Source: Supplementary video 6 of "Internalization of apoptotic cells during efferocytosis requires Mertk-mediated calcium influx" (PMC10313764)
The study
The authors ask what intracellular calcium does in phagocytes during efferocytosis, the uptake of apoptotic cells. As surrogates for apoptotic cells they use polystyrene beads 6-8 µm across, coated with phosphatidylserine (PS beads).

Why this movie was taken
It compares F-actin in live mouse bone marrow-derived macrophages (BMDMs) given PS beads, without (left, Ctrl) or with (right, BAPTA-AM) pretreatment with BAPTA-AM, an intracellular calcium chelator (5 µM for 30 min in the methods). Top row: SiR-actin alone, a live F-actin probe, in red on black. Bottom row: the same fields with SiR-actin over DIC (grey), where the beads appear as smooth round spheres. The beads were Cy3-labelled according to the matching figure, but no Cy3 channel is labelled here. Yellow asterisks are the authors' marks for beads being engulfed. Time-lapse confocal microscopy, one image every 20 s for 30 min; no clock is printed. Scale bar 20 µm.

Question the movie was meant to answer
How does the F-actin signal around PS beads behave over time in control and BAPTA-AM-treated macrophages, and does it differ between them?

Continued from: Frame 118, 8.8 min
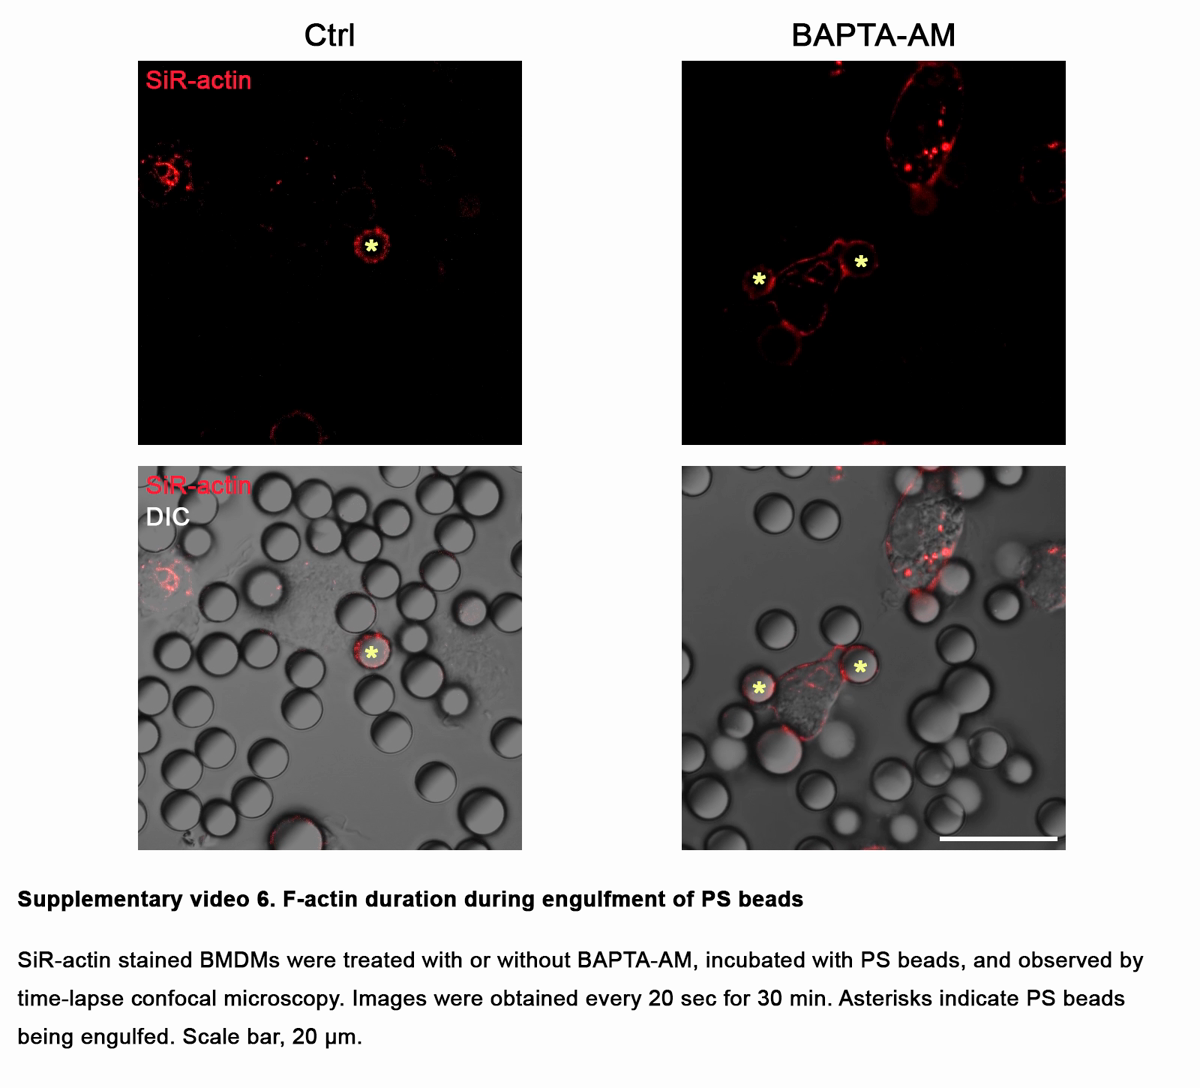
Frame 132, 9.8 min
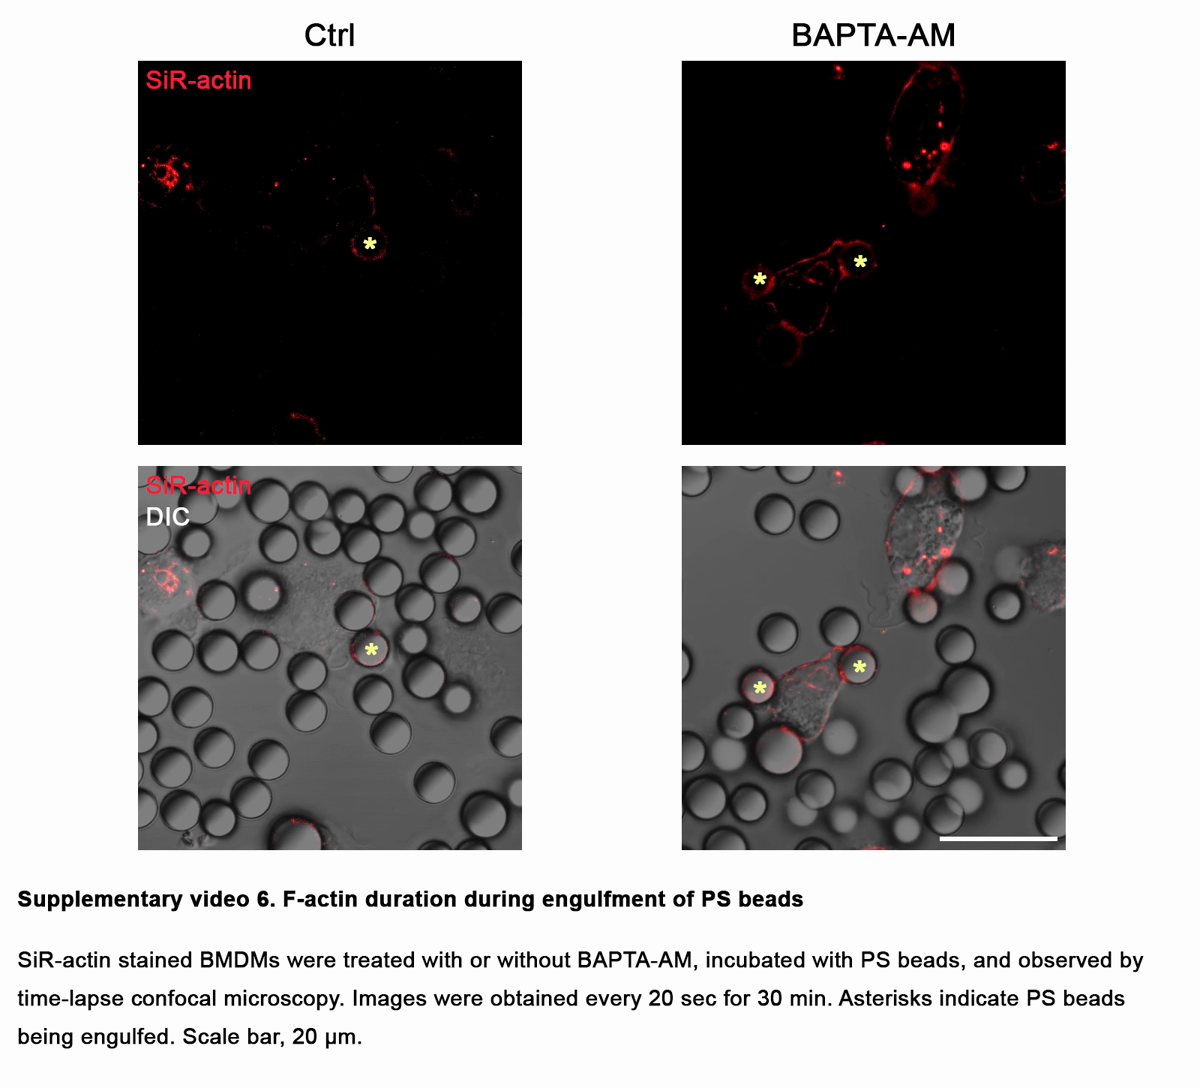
The control macrophage is repeating its assembly-then-loss cycle on the second bead. The F-actin ring stays bright to about 9.4 min and is a faint, broken rim by 9.8 min, about 2 min after its arc appeared. Two adjacent cups fading on similar schedules make programmed disassembly more likely than chance, while the neighbouring cell's stable clusters argue against bleaching. A thin arc also lines the outer side of the touching bead above, possibly cell-edge cortex rather than a new cup. At the lower edge, actin retreats from the large bead's sides into a patchy cap, so its filaments are also being lost or redistributed.

The BAPTA-AM-treated macrophage keeps rims and strong contact-side actin on both marked beads, over 6 min after marking for the end bead and over 3 min for the flank bead. Both outlast the bright phase of the two control rings. The end bead has also been drawn roughly 1.5 µm toward the cell since it was marked, and its rim continues to grow rather than fade. Calcium buffering therefore goes with long-lived cup actin here, but a cup that is still advancing slowly explains this as well as slow disassembly does.

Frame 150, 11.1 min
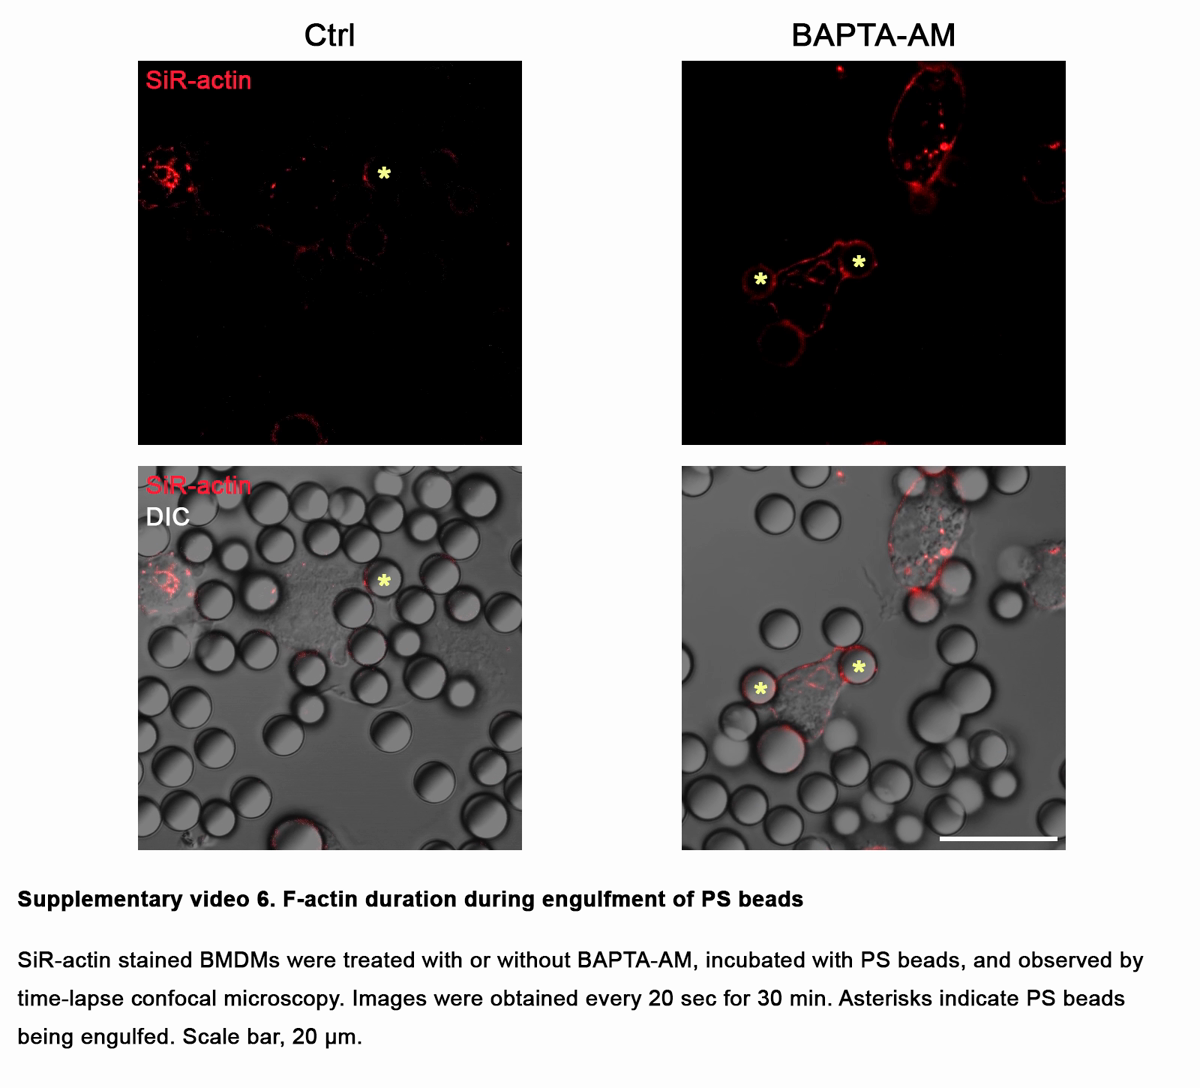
The control macrophage has completed its second round of cup disassembly and is starting a third. The second bead loses its mark by 10.1 min and its F-actin is almost gone by 10.5 min, giving a marked period of about 2.5 min, much like the first bead. A thin, weak rim is back on it by 11.1 min, so that clearance may not be final. Actin now gathers on the cell-facing side of a newly marked bead farther along the same edge. The arc I assigned to cell-edge cortex at 9.8 min lay between this bead and its neighbour, so it may have been an early response to this one. At the lower edge, the large bead's patchy cap extends back down both sides, so actin there is being redistributed rather than simply lost.

The BAPTA-AM-treated macrophage keeps rims and strong contact-side actin on both marked beads, about 7.5 min after marking for the end bead and 4.5 min for the flank bead. The end bead's rim now covers most of its circumference and is about half as bright again as at 6 min, so filaments are still accumulating there. Prolonged cup actin is clearer in this cell, with slow cup advance contributing; whether disassembly is also slowed cannot yet be told.

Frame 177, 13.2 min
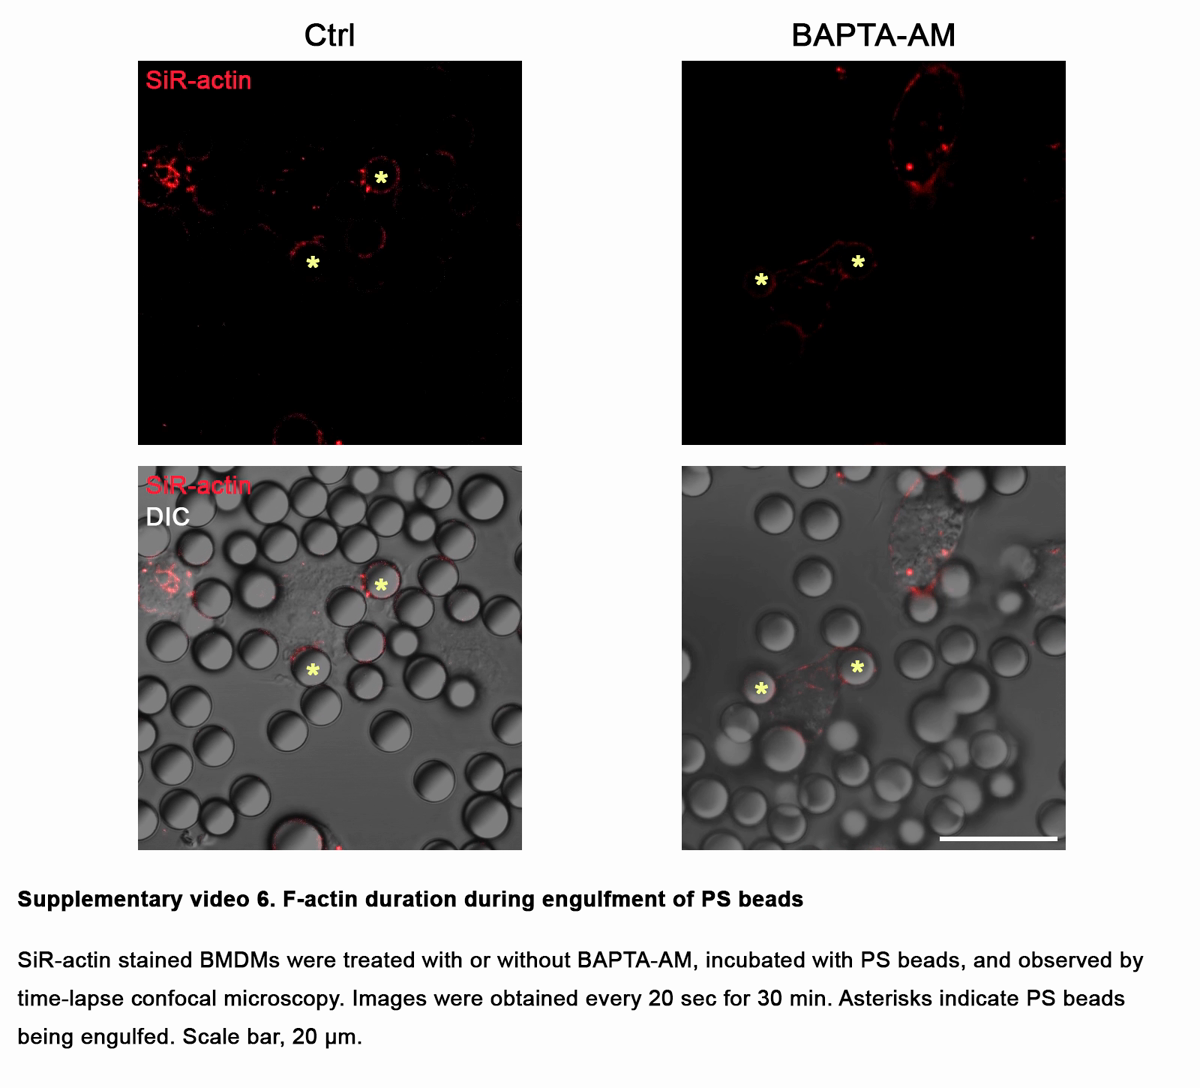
The control macrophage is now building two cups at once, and actin is returning to a bead it had already processed. Its third bead's actin spreads from the cell-facing side into a patchy ring by 13.2 min, brightest at about 12.8 min, with clumps where bead meets cell. Another bead at its edge, marked by 11.8 min, gains an arc on its cell-facing side. Between them, the second bead, nearly bare at 10.5 min, carries a strengthening arc on one side although its mark is gone. Local actin assembly can therefore restart, both on new beads and on an old one, so clearance from the second bead was temporary. Either actin re-formed on a completed phagosome or the bead was never fully sealed; the movie cannot separate these.

The BAPTA-AM-treated macrophage keeps both beads marked, about 9.6 and 6.7 min after marking, but their actin dims from about 12.1 min and only faint traces remain at 13.2 min. This could be the start of disassembly. However, the opposite-end arc and the upper cell's cortex and clumps dim too, and the DIC image darkens and softens late, so a focus or optical change probably contributes. The earlier persistence still stands; its endpoint is uncertain.

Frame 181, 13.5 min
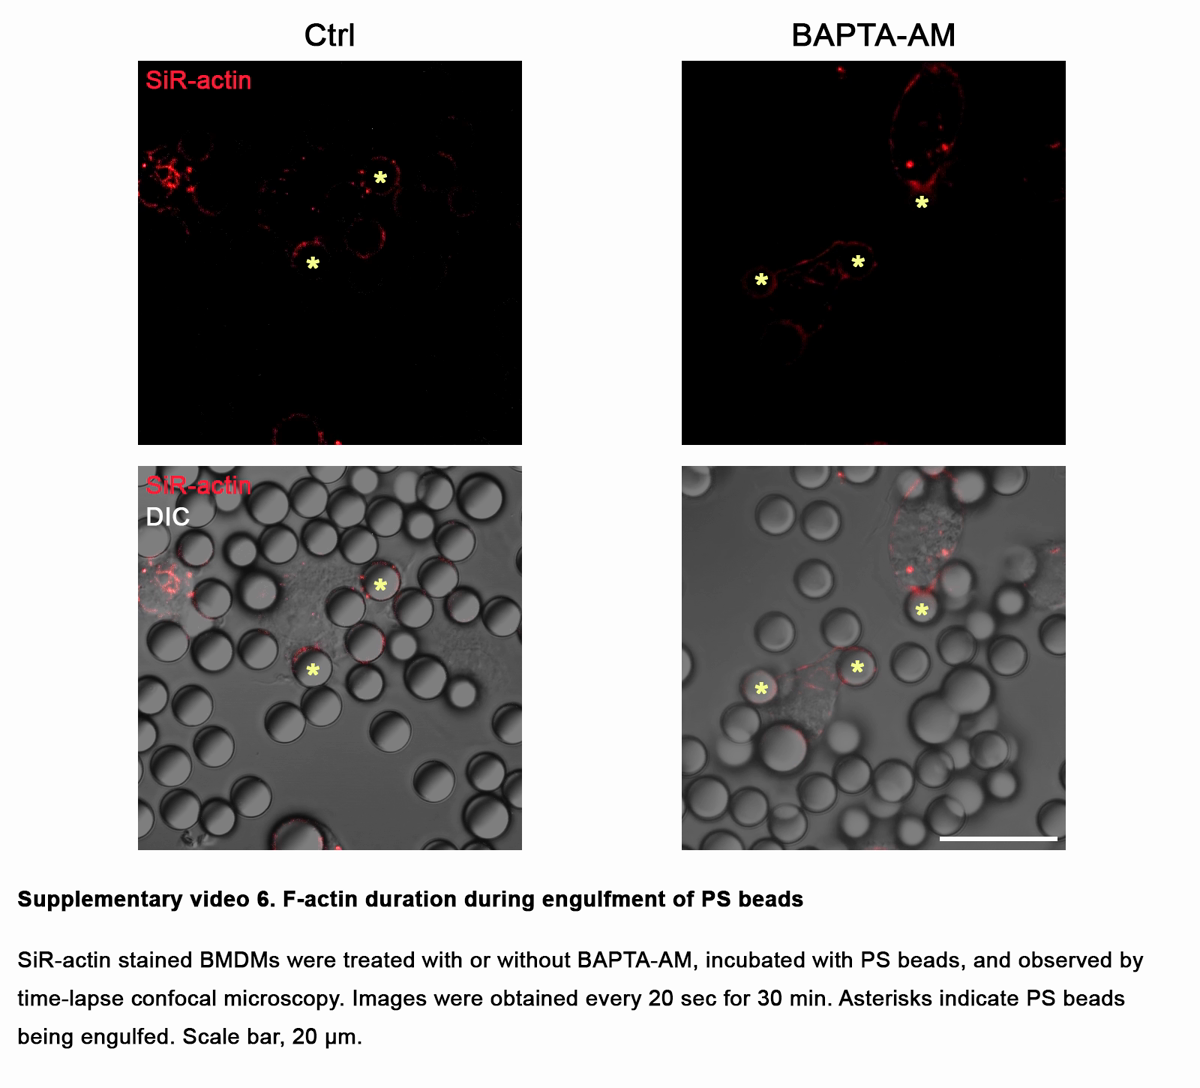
The control macrophage is starting to lose actin from its third cup. The contact-side clumps seen at 13.2 min have shrunk to scattered puncta and the rim is fainter, at least 2.4 min after marking, in line with the first two beads, although a 20 s step could be flicker. The newer marked bead keeps its cell-facing arc. On the second bead, between them, actin now extends from a short arc into a faint, near-complete ring, so renewed assembly there is continuing. In other phagocytes, F-actin can re-form around phagosomes after uptake, seen in Syk-deficient macrophage-like cells [PMC7744523]; whether that is happening here is a guess.

With BAPTA-AM, the upper macrophage's lower bead is newly marked, although dense actin has sat at this contact since about 8.8 min, so the mark trails the recruitment. The actin lies at the narrow contact without surrounding the bead. The elongated cell's two beads stay marked at about 9.9 and 7 min, and thin rims remain visible on both. DIC focus has shifted again, so the recent dimming still cannot be read as disassembly.

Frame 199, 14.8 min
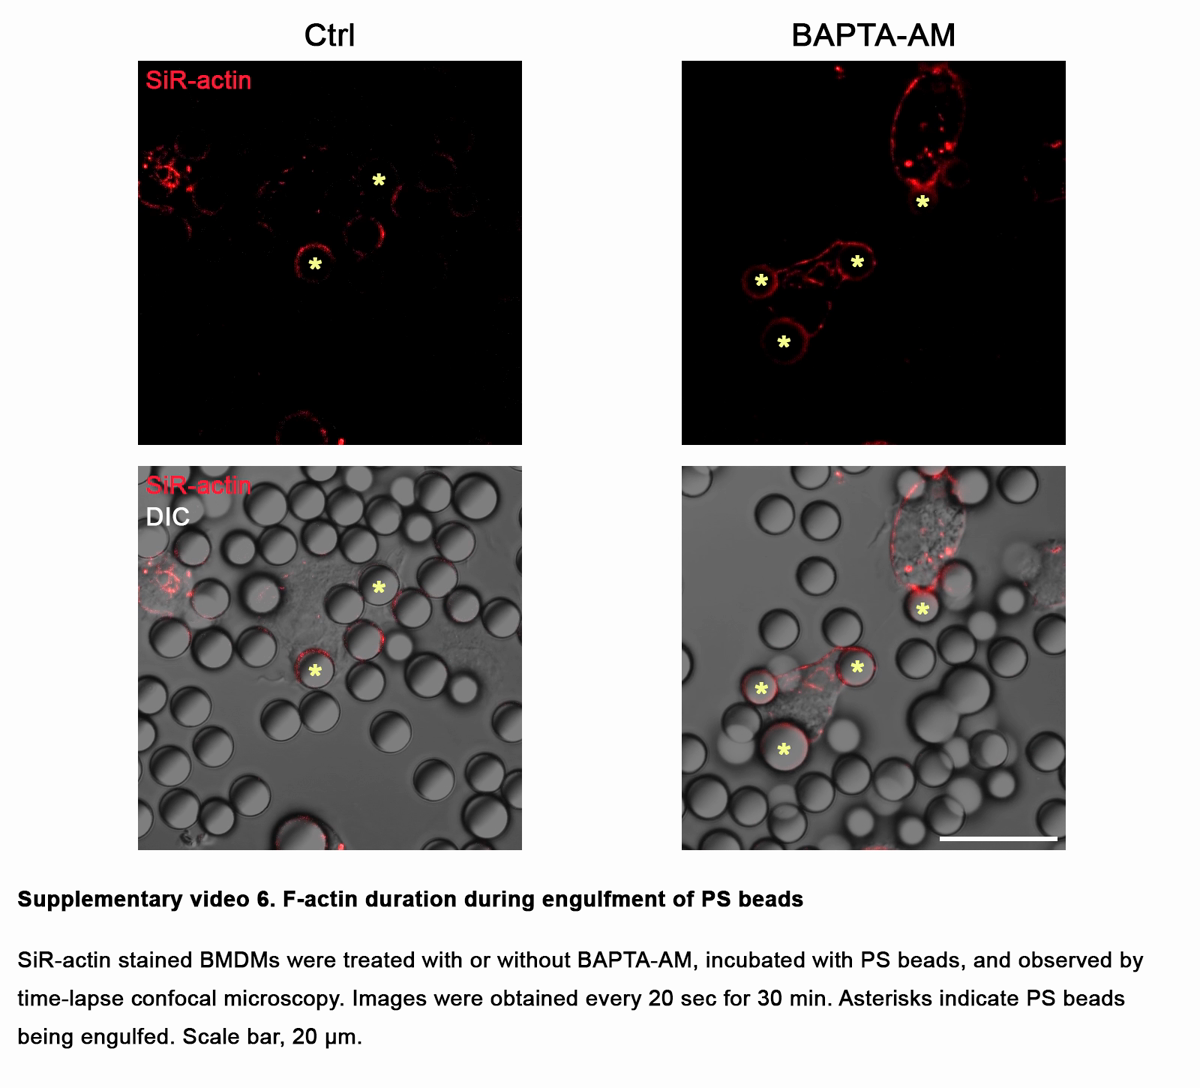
The BAPTA-AM-treated macrophage has kept its cup actin after all. As DIC focus recovers, both marked beads regain clear F-actin rims, about 11 min after marking for the end bead and 8 min for the flank bead. The dimming from about 12 min was therefore mostly a focus effect, not the start of disassembly. Its large opposite-end bead, newly marked by 14.6 min, has a rim that is strong toward the cell and faint on the far side, although actin has followed this bead since about 4.7 min, so marking lags the first visible recruitment. The upper cell still concentrates actin at its marked bead's narrow contact, with only faint signal around the bead.

The control macrophage has meanwhile stripped nearly all actin from its third bead, which is still marked, while the arc on its newer bead grows into a nearly complete ring. Three control cups have now lost their first wave of actin within minutes, each staying above half its peak brightness for only about 1.5 min. The second bead, however, is brightening again along one side, so rapid loss does not mean permanent clearance. The contrast with calcium-buffered cells is in how long each wave lasts.

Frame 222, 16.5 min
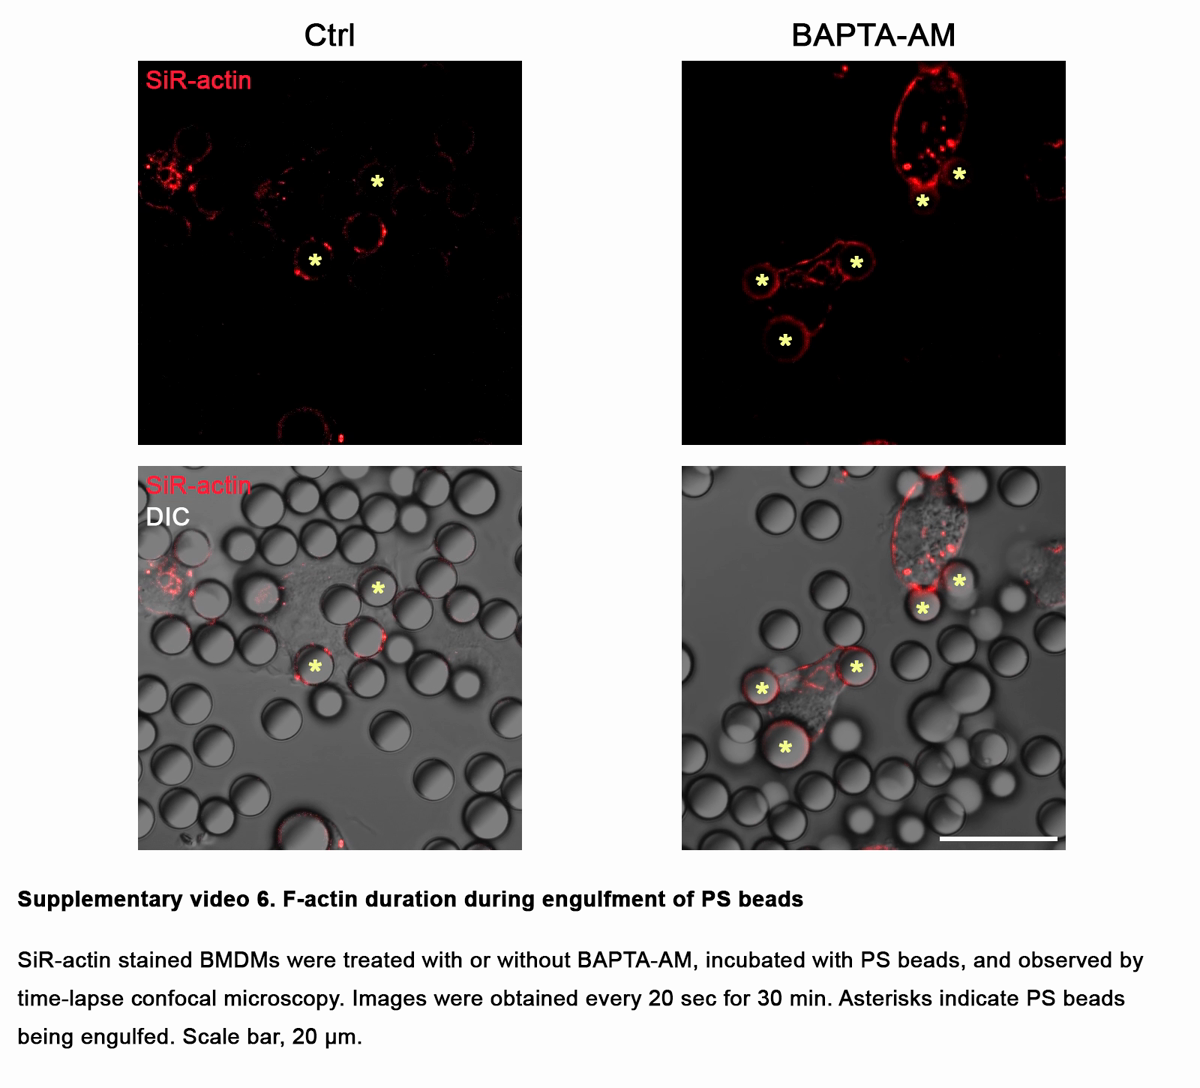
The control macrophage is probably moving its fourth cup from assembly into actin disassembly. F-actin on this bead brightens until about 15.5 min, then by 16.5 min the arc has broken into separate clumps and short segments, almost 5 min after marking, as the bead shifts slightly toward the cell. Fragmentation fits net filament loss, but one patchy ring could also be remodelling. The third bead stays marked with almost no actin, so marks do not track actin lifetime exactly. The second bead, between them, has built a partial ring with bright clumps during this second wave of actin, about 6 min after its first ring vanished, showing that control cells can re-form bead-associated actin.

The BAPTA-AM-treated elongated macrophage retains rims on all three beads, about 13 and 10 min after marking for the end and flank beads. Its upper neighbour has a second bead newly marked by 15.9 min, with faint actin at the contact, while dense actin persists at the first. Calcium-buffered cells thus keep starting cups without visibly clearing old ones, although slow or stalled closure remains possible.

